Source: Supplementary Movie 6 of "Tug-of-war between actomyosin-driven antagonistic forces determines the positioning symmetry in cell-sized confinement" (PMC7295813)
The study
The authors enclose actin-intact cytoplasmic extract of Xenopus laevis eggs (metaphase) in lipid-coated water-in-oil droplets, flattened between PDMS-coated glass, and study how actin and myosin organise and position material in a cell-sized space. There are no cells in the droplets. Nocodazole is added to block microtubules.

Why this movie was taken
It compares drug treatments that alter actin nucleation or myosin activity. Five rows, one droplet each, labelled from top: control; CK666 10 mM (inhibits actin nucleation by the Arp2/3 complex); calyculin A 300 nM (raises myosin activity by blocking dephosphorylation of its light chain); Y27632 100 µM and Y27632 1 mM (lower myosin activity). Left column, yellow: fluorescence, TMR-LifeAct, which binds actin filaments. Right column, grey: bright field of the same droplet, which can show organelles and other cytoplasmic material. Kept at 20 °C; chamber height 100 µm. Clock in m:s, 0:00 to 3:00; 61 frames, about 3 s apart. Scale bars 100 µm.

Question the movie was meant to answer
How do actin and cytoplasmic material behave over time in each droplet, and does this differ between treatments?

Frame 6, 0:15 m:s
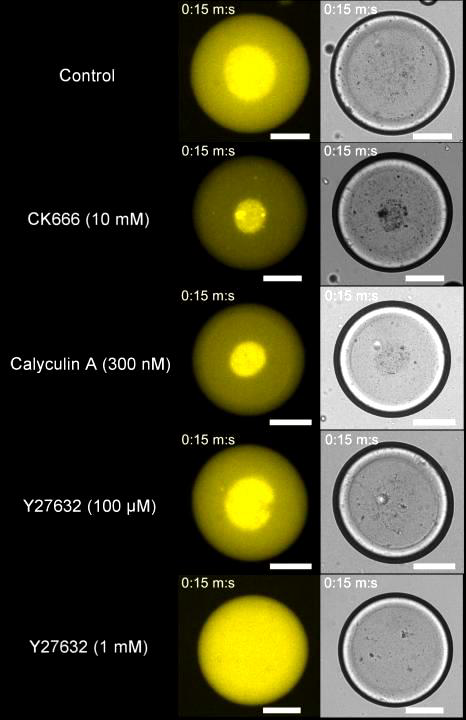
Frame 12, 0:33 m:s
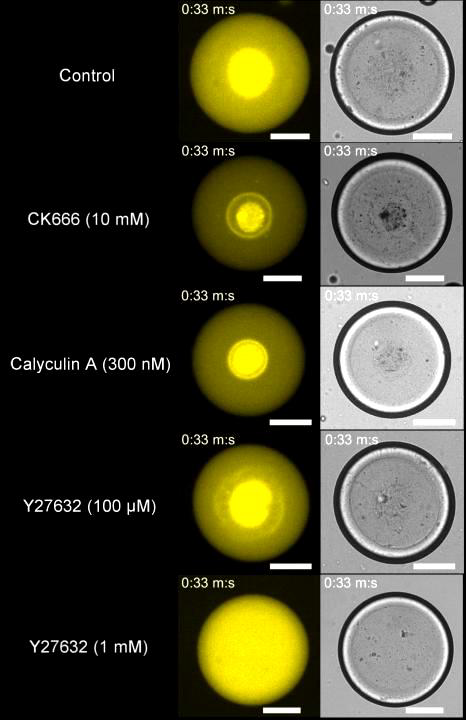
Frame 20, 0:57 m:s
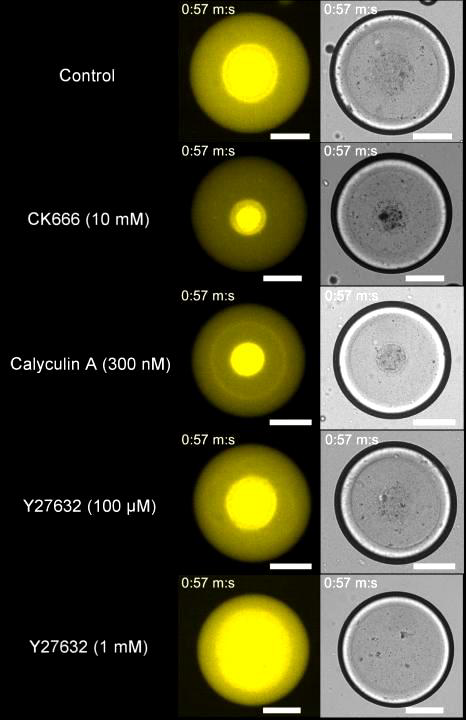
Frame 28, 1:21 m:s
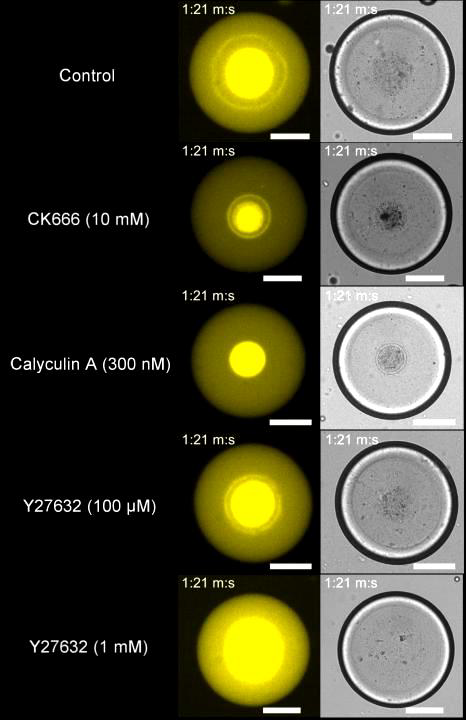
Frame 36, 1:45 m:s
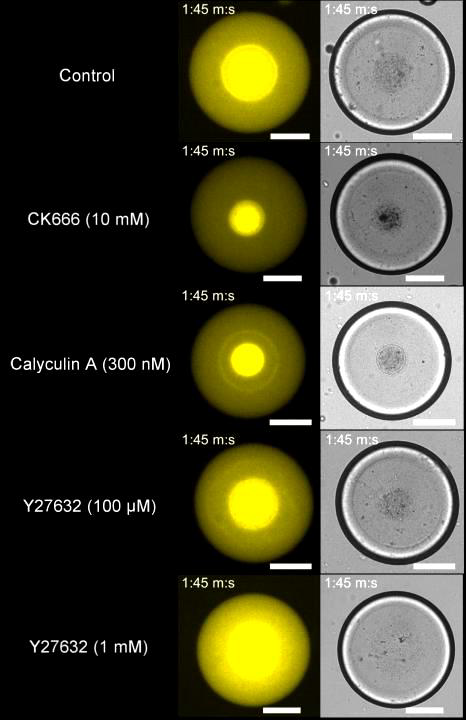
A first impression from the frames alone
Cargo compacts into an inner zone while the actin core keeps its size, leaving an outer core shell with little cargo. Seen: in the control the cargo cluster shrinks from roughly 70 to 45 µm in radius while the actin core stays similar or widens; at 100 µM Y27632 the final dark cluster also occupies clearly less area than the actin core. Inference: the core is not a static plug. Actin probably still flows inward and turns over inside it, so that cargo is carried to the middle while newly delivered actin sustains the outer shell. The core edge and the cargo edge would then be set by different things, assembly against disassembly for one and packing for the other. LifeAct display saturation hides any internal gradient.

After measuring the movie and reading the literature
Organelle cluster compacts inside a flowing actin shell
In droplets of frog egg extract, gathered organelles keep packing into a tighter central ball while the outer edge of the bright actin zone around them stays put, with material still flowing inward through that zone.

Droplets of metaphase frog egg extract contract their actin and sweep organelles into a central cluster; waves of new actin then arrive from the boundary. The first reader noticed that the cluster goes on shrinking while the bright actin core does not.

Two limits come first. LifeAct is clipped across most of the core, and the authors' less saturated kymographs show the densest actin as two shoulders that themselves move inward. And no bleaching was done, so actin turnover inside the core is untested.

For the outer edge the observation holds in 2 of 2 untreated droplets. In the control the cargo radius falls from 61 to 45.5 µm while the LifeAct edge stays between 57 and 70 µm; in Movie 1 cargo falls from 51 to 34 µm inside an edge of 50-61 µm. At 100 µM Y27632 the final gap is clear (35 against 54 µm), but a change over time is not established, since one measure of the actin edge falls as well. Cargo ends smaller than the core in 6 of 6 measurable droplets, only narrowly with CK666. A texture measure is less clear than darkness in the control and calyculin A. Confocal movies show a ring of dense actin round a dimmer centre in 3 of 3. The shell is cargo-poor rather than empty.

The core is not a static plug: bright-field material inside it moves inward in 3 of 3 active droplets tested, at about 17-22 µm/min in Movie 1 and 7-10 µm/min in the control and 100 µM Y27632 droplets. This follows cargo, but LifeAct tracks move inward there too. In one phalloidin droplet, flow persisted early, then nearly stopped, and core and cargo stalled together at about 57 and 49 µm. The remaining gap shows that turnover is not the whole cause. That two separate rules set the two edges is inference.

The idea is known. Ierushalmi and colleagues (PMC7173961) describe an aggregate in an exclusion zone surrounded by dense actin, inward flow that vanishes at the aggregate, and a stationary density kept by rapid disassembly. The source paper plots the kymographs and flow but, in the text read, does not compare the two edges. What is left is a time course of packing under waves, with few droplets and a control whose early window does not fit simple slowing. The deciding test is unsaturated two-colour confocal imaging with a bleached ring.

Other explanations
1. Clipping and out-of-focus epifluorescence widen the core. Partly true: see kymographs. Against as whole cause: levels 200-250 do not shrink from 1:00 to 2:54 in the control or Movie 1 while cargo does, and confocal sections show an actin shell. About 15% as main cause; very likely contributes to gap width. 
2. Static actin plug with settling cargo. Against: inward speed inside the core in 3 of 3 tested droplets and inward LifeAct tracks. About 5%. 
3. Focus or contrast change makes cargo look smaller. Against: directed inward displacement with deepening darkness (control 4.8 to 36.6 grey levels). For: the control texture edge is not monotonic. About 5%. 
4. Shell cargo is present but faint. Partly true: Movie 1 shows particle rings in the shell. The shell is cargo-poor, not cargo-free.

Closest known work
PMC7173961 (Ierushalmi et al., eLife 2020; opened, passages read) is nearest. Same: Xenopus extract droplets; a bright-field aggregate in an exclusion zone 'surrounded by regions of high actin network density'; inward flow rising with distance and approaching zero at the aggregate; rapid disassembly keeping network density stationary. Differs: steady contraction rather than waves; in the passages read, no minute-by-minute aggregate radius against actin edge. It credits Malik-Garbi et al. 2019, not found in the searches and not opened. PMC7295813 (source, opened): plots most of it without stating it. PMC7759381 and PMC13639344: abstracts only. Left as new: only the time course of aggregate packing under waves.

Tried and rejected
Texture as cargo edge: noisy in low-resolution rows and disagreed with darkness; reported, not used as the main measure. Steepest LifeAct slope: close to the clip limit; used only as a caution, where it counts against divergence in 100 µM Y27632. Flow beyond r about 76 µm: low correlation in Movie 1, near zero in the control, probably fixed debris. In the control, speed does not rise steadily with radius, unlike Movie 1; fixed debris may dilute it, but this was not tested. CK666 and 1 mM Y27632: clumped or sparse cargo, not used as support for divergence. Apparent widening of the Movie 1 core: put down to wave phase and clipping.

